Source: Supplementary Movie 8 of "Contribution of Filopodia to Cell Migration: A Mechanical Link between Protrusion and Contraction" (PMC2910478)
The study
The authors film living B16F1 mouse melanoma cells expressing pairs of fluorescent actin-binding proteins, to study how filopodia (used broadly here for peripheral actin bundles, including microspikes and retraction fibres) behave as cells migrate.

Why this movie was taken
It belongs to a comparison of cells with different lamellipodium shapes and transition zone widths. This cell was chosen as an example with small, irregularly shaped lamellipodia and a narrow transition zone, and attention is on its stationary filopodia. No drug treatment is mentioned. mCherry-actin (red) reports actin; GFP-myosin II (green) reports myosin II; overlap looks yellow to orange. Single panel, merged colours, widefield fluorescence, 100x oil objective, glass coated with 5 µg/ml laminin, 37°C. Frames are 30 s apart; no clock or scale bar is printed.

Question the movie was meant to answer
Where is myosin II relative to actin structures at the cell edge, including filopodia, and does this change over time?

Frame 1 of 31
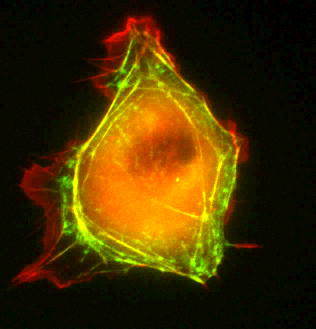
This B16F1 melanoma cell moves by balancing two actin systems. At its rim, actin assembly, known from other work to be largely Arp2/3-driven, pushes out thin lamellipodia, with parallel bundles forming filopodia. Behind them, myosin II assembles into bipolar filaments that pull on antiparallel actin, forming contractile bundles anchored to the laminin through adhesions. The transition zone lies between the two, and the movie asks whether myosin II enters the edge structures, particularly stationary filopodia, as they age.

At the start the cell is polygonal and has no single dominant front. Several small, ragged lamellipodia sit at its tapered end, along one flank and at separate corners. These sheets and most of the slender spikes carry actin with little detectable myosin II. There are already exceptions: the lone spike near the lower corner carries myosin II along roughly its inner two-fifths, where its actin is faint, and one thin fibre inside the flank sheet carries it too. Elsewhere myosin II begins abruptly at the sheet bases as discrete puncta, probably filament clusters, and coincides with actin in thick bundles that line the cell's straight and concave sides, which suggests tension between adhesion sites. A few bundles running toward a spread corner also contain both proteins. The mixed haze over the cell body is mostly out-of-focus signal from its thickness, so it is not evidence of binding; the dimmer patch is probably the nucleus. Whether any spike is stationary, or extending rather than left by retraction, cannot yet be judged.

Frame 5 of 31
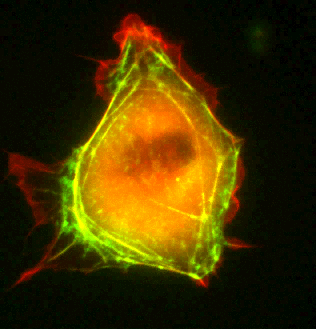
The cell moves its protrusion from site to site while its contractile frame holds still. Over two minutes, a new actin sheet grows from the previously straight flank beside the tapered end, starting as a small bulge and then spreading along the edge. Local activation of actin assembly, probably through Rac and Arp2/3, would explain this, and the myosin-bearing bundle behind it need not dissolve first. Myosin II stays on that bundle, so sheet and contractile actin sit almost side by side. The adjacent corner sheet meanwhile collapses to a short spike.

On the opposite flank, the sheet's upper part advances while its lower part withdraws, and myosin II steadily brightens in the cell body behind it. Thin fibres now stand out in the actin-poor gap behind the sheet. The one that carried myosin II from the start now carries somewhat more, still confined to its inner part. The spread corner narrows to a concave-sided point, consistent with retraction around an adhesion. The lone spike near the lower corner stays anchored, and myosin II keeps to the same inner part of its shaft, as a small actin sheet forms around its base. The motor can therefore sit in a filopodium for minutes without that filopodium being pulled in.

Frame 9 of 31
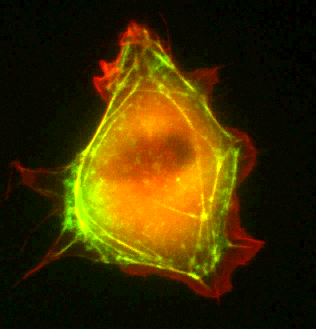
The cell is shifting protrusion toward its lower corners while the older flank sheet retracts. Fresh actin sheets spread from the corner below the lone spike, along the underside and up the flank, and the corner that had shrunk to a short spike regrows a rounded sheet in the last minute. All remain without detectable myosin II, so new protrusion outpaces any myosin assembly.

The lone spike stays anchored while the sheet advances along it to its tip. Myosin II, held until now in the inner shaft, begins to reach slightly farther out as the sheet engulfs it. In spreading fibroblasts, filopodial adhesions elongate when a lamellipodium overruns them (PMC4167701), so a firmer grip along the shaft could let more myosin II assemble there; outward spread from the base is another possibility.

On the opposite flank, the sheet collapses to a narrow tongue framed by two thin fibres. One already carried myosin II; the upper one now shows it faintly along most of its length, so these are more than bare retraction fibres. Myosin II brightens in the neighbouring cell body to about twice its starting level, consistent with local contraction, though thickening could contribute. Near the tapered end, one sheet crumples into dense, actin-rich folds, suggesting ruffling after poor adhesion.

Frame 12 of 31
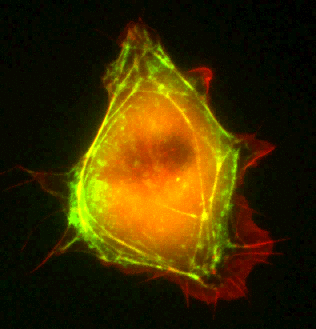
The cell is now committing protrusion to its lower corner while its other sheets fail, and where one fails, myosin II takes its place. The folded ruffle beside the tapered end loses actin over 90 seconds. A mesh of both proteins is left at the edge there, so the transition zone has reached the margin. Myosin may assemble on leftover actin filaments, or existing clusters may be unmasked as the overlying actin fades. The next sheet along the opposite side folds into a dense actin rim, probably another ruffle. The corner sheet below it narrows to a point, and thin fibres inside it now carry myosin II.

At the lower corner, the sheet broadens and several actin spikes cross its edge, their outer shafts without detectable myosin II. The lone spike lengthens well beyond its earlier tip beside a new parallel one, so its base is stationary but its tip grows. Myosin II reaches farther out along its shaft, to about half its length, and roughly doubles in the middle section. This is the clearest sign so far that a stationary filopodium gains myosin II with time.

On the retracting flank, myosin II strengthens along the upper fibre almost to its tip. The lowest fibre shortens from its tip; the branch near its base has carried both proteins from the start, so it does not show new entry.

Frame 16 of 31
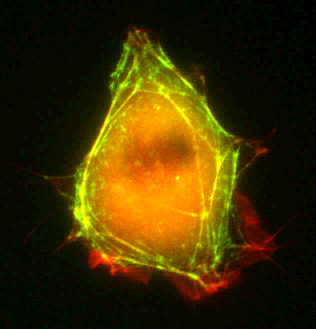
The cell now turns its newest protrusions back on themselves while its older ones collapse toward the myosin zone. At the lower corner, the broad sheet starts folding within 30 seconds into dense actin ridges near its base. The underside sheet extends toward the opposite flank, then also crumples there. Ruffling after weak adhesion probably explains both, though local actin assembly could add to the brightness. These folds lack clear myosin II except where they meet the myosin-bearing bundle.

Beside the lone spike, the sheet narrows and an actin-poor gap opens behind it. Myosin II appears on fine arcs that run from the spike's shaft back to the cell edge on either side, so the stationary spike becomes the anchor for a new piece of the contractile network. After myosin inhibition is lifted in fibroblasts, myosin II filaments form preferentially on filopodial bundles and on concave bundles made by filopodial roots (PMC3396643), which this resembles. The neighbouring spikes converge and splay, so their actin-only outer shafts swing while the lone spike's base holds.

On the opposite flank, the myosin II patch in the body dims, consistent with a contraction now relaxing, while the fibres outside draw in: the spread corner's bundle shortens by nearly half and the upper fibre carries a bright myosin II spot near its outer end. At the tapered end and the upper side sheets, actin dwindles, leaving myosin-bearing fibres close to the margin, again where protrusion has failed.

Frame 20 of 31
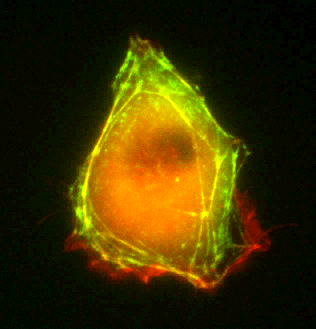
The cell is retracting most of its edge, and myosin II builds up on the fibres that retraction leaves. The corner sheet on the upper side shrinks over two minutes to a short stub, whose thin fibres carried some myosin II already and now carry it to the tip, ending in a bright spot. Compaction as the fibres shorten, with further assembly, would explain this; fading actin cannot, because the myosin signal itself rises. On the opposite flank, the last myosin-bearing fibres fold into the cell body, leaving bright puncta at the margin. The tapered end, whose contractile frame had held its place until now, begins to pull back as myosin II brightens behind it, consistent with contraction.

At the lower corner, the sheet folds back onto the myosin-bearing bundle. Between there and the lone spike, it narrows to a concave actin rim, and a myosin-bearing fibre now lines that rim, brightening steadily and joining corner to spike. Actin left by a failing sheet has thus been bundled and gained myosin II between two anchored points. Myosin II in the spike extends farther along its shaft than before, while its base holds; of its neighbours, only one bent outer spike remains.

In the last minute, a small actin sheet emerges beside a mixed-signal fibre at the opposite lower corner, so nearby myosin II does not preclude new protrusion.

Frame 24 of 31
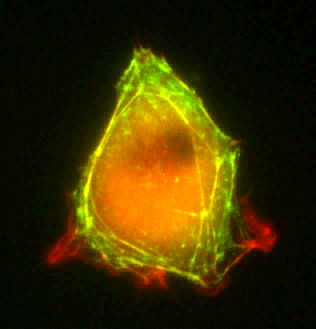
The cell restarts protrusion along its lower edge, but each new sheet lasts only a minute or two. At the opposite lower corner, the young actin sheet spreads for about a minute beside the stationary mixed-signal fibre and extends thinly up the flank, then narrows into a dense, pointed tongue, probably by folding or lateral retraction. A second sheet bulges from the underside and splits into short actin-rich prongs. Neither shows clear myosin II, while myosin-bearing fibres hold their places just behind, including one running to the base of the underside sheet.

The lone spike's outer shaft disappears as the neighbouring sheet advances and thickens. It may have shortened or been absorbed; its proximal mixed-signal fibres persist, so myosin II has marked the lasting part rather than the dynamic tip.

The tapered end keeps retracting, and the upper side stub's mixed fibres are drawn in to the myosin-rich margin. That fits myosin-driven retraction, although loss of adhesion could also contribute.

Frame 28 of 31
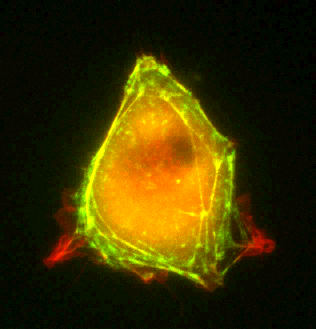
The cell keeps drawing in its tapered end while protrusion persists only in patches at its lower corners. The tip moves steadily toward the body as the diffuse myosin II behind it fades over two minutes, leaving the signal mainly in marginal bundles and a bright cluster at the edge. This suggests contraction gathers myosin filaments into fewer cables, though some may disassemble. Over the same two minutes myosin II rises again along the opposite flank, so contractile activity appears to shift around the cell rather than simply decline.

The pointed tongue at the opposite lower corner now gains myosin II. It was free of detectable signal at the start of this interval; within 30 seconds a faint fibre appears at its base, and two then converge partway toward the tip while actin there is still dense. Myosin II therefore enters within minutes once a young sheet stops spreading and condenses into a bundle. The underside prongs shrink to a small rim whose fibre brightens in myosin II, and the sheet at the lowest corner withdraws to its bundles. The fibre linking that corner to the lone spike looks more mixed, mainly because its actin dims while its myosin II hardly changes. Hair-thin trailing fibres beneath the cell remain without detectable myosin II.

A faint new actin sheet spreads above the tongue in the last minute, just outside the myosin-rich flank.

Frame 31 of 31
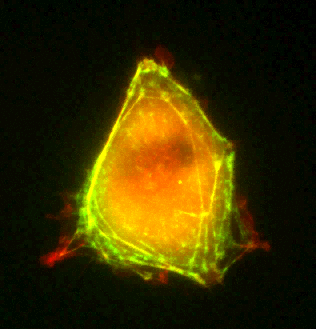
The cell ends as it began, with short-lived actin sheets outside a persistent myosin II frame, but it now protrudes again at the retracting tapered end. Over 90 seconds, a thin actin projection there widens into a small rounded sheet without detectable myosin II, directly beyond the bright myosin cluster at the edge. Contractile myosin at the margin therefore does not block local actin assembly.

The lower-corner sheets fail meanwhile. The faint flank sheet becomes ragged and folded, and the sheet beyond the lone spike thins to a narrow tip, leaving the spike's myosin-bearing shaft and the arcs that join it in place. As actin clears from the base of the pointed tongue, the two fibres that converge inside it stand out, and myosin II on them goes on brightening, most of all where they meet. That meeting point hardly moves while actin continues beyond it to the tip, so the myosin-bearing part again stops short of the actin-only end. Unmasking by the thinning actin cannot account for the rise, because the myosin signal itself increases.

The mixed-signal fibre from the lowest corner holds its position. Myosin II thus marks the bases and shafts of lasting bundles, while sheets and outer tips remain mainly actin.

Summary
This melanoma cell runs two actin systems side by side. Short-lived actin sheets and spike tips form the edge, while bundles carrying both actin and myosin II form a lasting contractile frame just behind. At 0 min, small ragged sheets flank this frame without detectable myosin II, although a lone spike already carries it in its inner shaft. By 4 min, protrusion has moved to the lower corners and the opposite flank's sheet is collapsing into thin fibres, two of which carry myosin II. From 5.5 to 7.5 min, sheets fold into dense ridges, probably ruffles that adhered poorly, and myosin II spreads along the spike and onto fine arcs joining it to the cell edge. By 9.5 min, most of the edge is retracting, and a myosin-bearing fibre lines the concave rim between spike and corner. Around 11.5 min, new sheets appear along the lower edge, but most last only minutes; one condenses into a tongue that gains myosin II from 12 min. The contractile frame at the tapered end holds for about 8 min, then draws in, and a small actin sheet grows there by 15 min. The cell never establishes one dominant front, and its spread area shrinks by about a fifth.

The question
The movie largely answers it. Myosin II lies in puncta and bundles behind the sheets, with almost none in sheets or outer spike shafts (frames 1, 9, 24). It also sits in the inner shaft of stationary filopodia, and this changes with time. In the lone spike it is present at frame 1, reaches about twice as far by frame 20, and is still there at the end although the outer actin has turned over. The arcs and concave fibre beside the spike gain it between frames 12 and 21, and the pointed tongue from frame 25. The myosin signal rises on its own in these places, so fading actin or mCherry bleaching does not explain it, and bright actin sheets nearby show almost none, so spill-over does not either. Whether myosin II travels out from the base, assembles in place or rides bundles swept inward is not resolved. Assembly on filopodial bundles and on concave bundles made by their roots is described in fibroblasts (PMC3396643).

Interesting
1. A myosin-bearing fibre inside the cell shortens to roughly half its initial visible length by about 9.5 min and then stays short, while the node joining it to other bundles barely moves (frames 1, 16, 20). It could be contracting or disassembling from its free end, though focus could contribute. Confidence is moderate. Photobleached marks along it, in confocal stacks, would distinguish these.

2. Diffuse myosin II rises and falls by region: at the opposite flank it peaks near 4.5 min, at the tapered end near 10 min, and it then climbs again at the flank. The tapered end retracts during and after its own peak, while bundles along the other side nearly hold position. I am confident of the timing, less that it reflects contraction, since thickness also matters in widefield. A RhoA biosensor with traction force microscopy would test it.

3. A new sheet emerges directly beyond a bright myosin cluster at the tapered end (frame 31). Contraction may locally help restart protrusion, but one event could be coincidence, so confidence is low. Timing many such events with a Rac biosensor, and locally inhibiting myosin, would test the link.

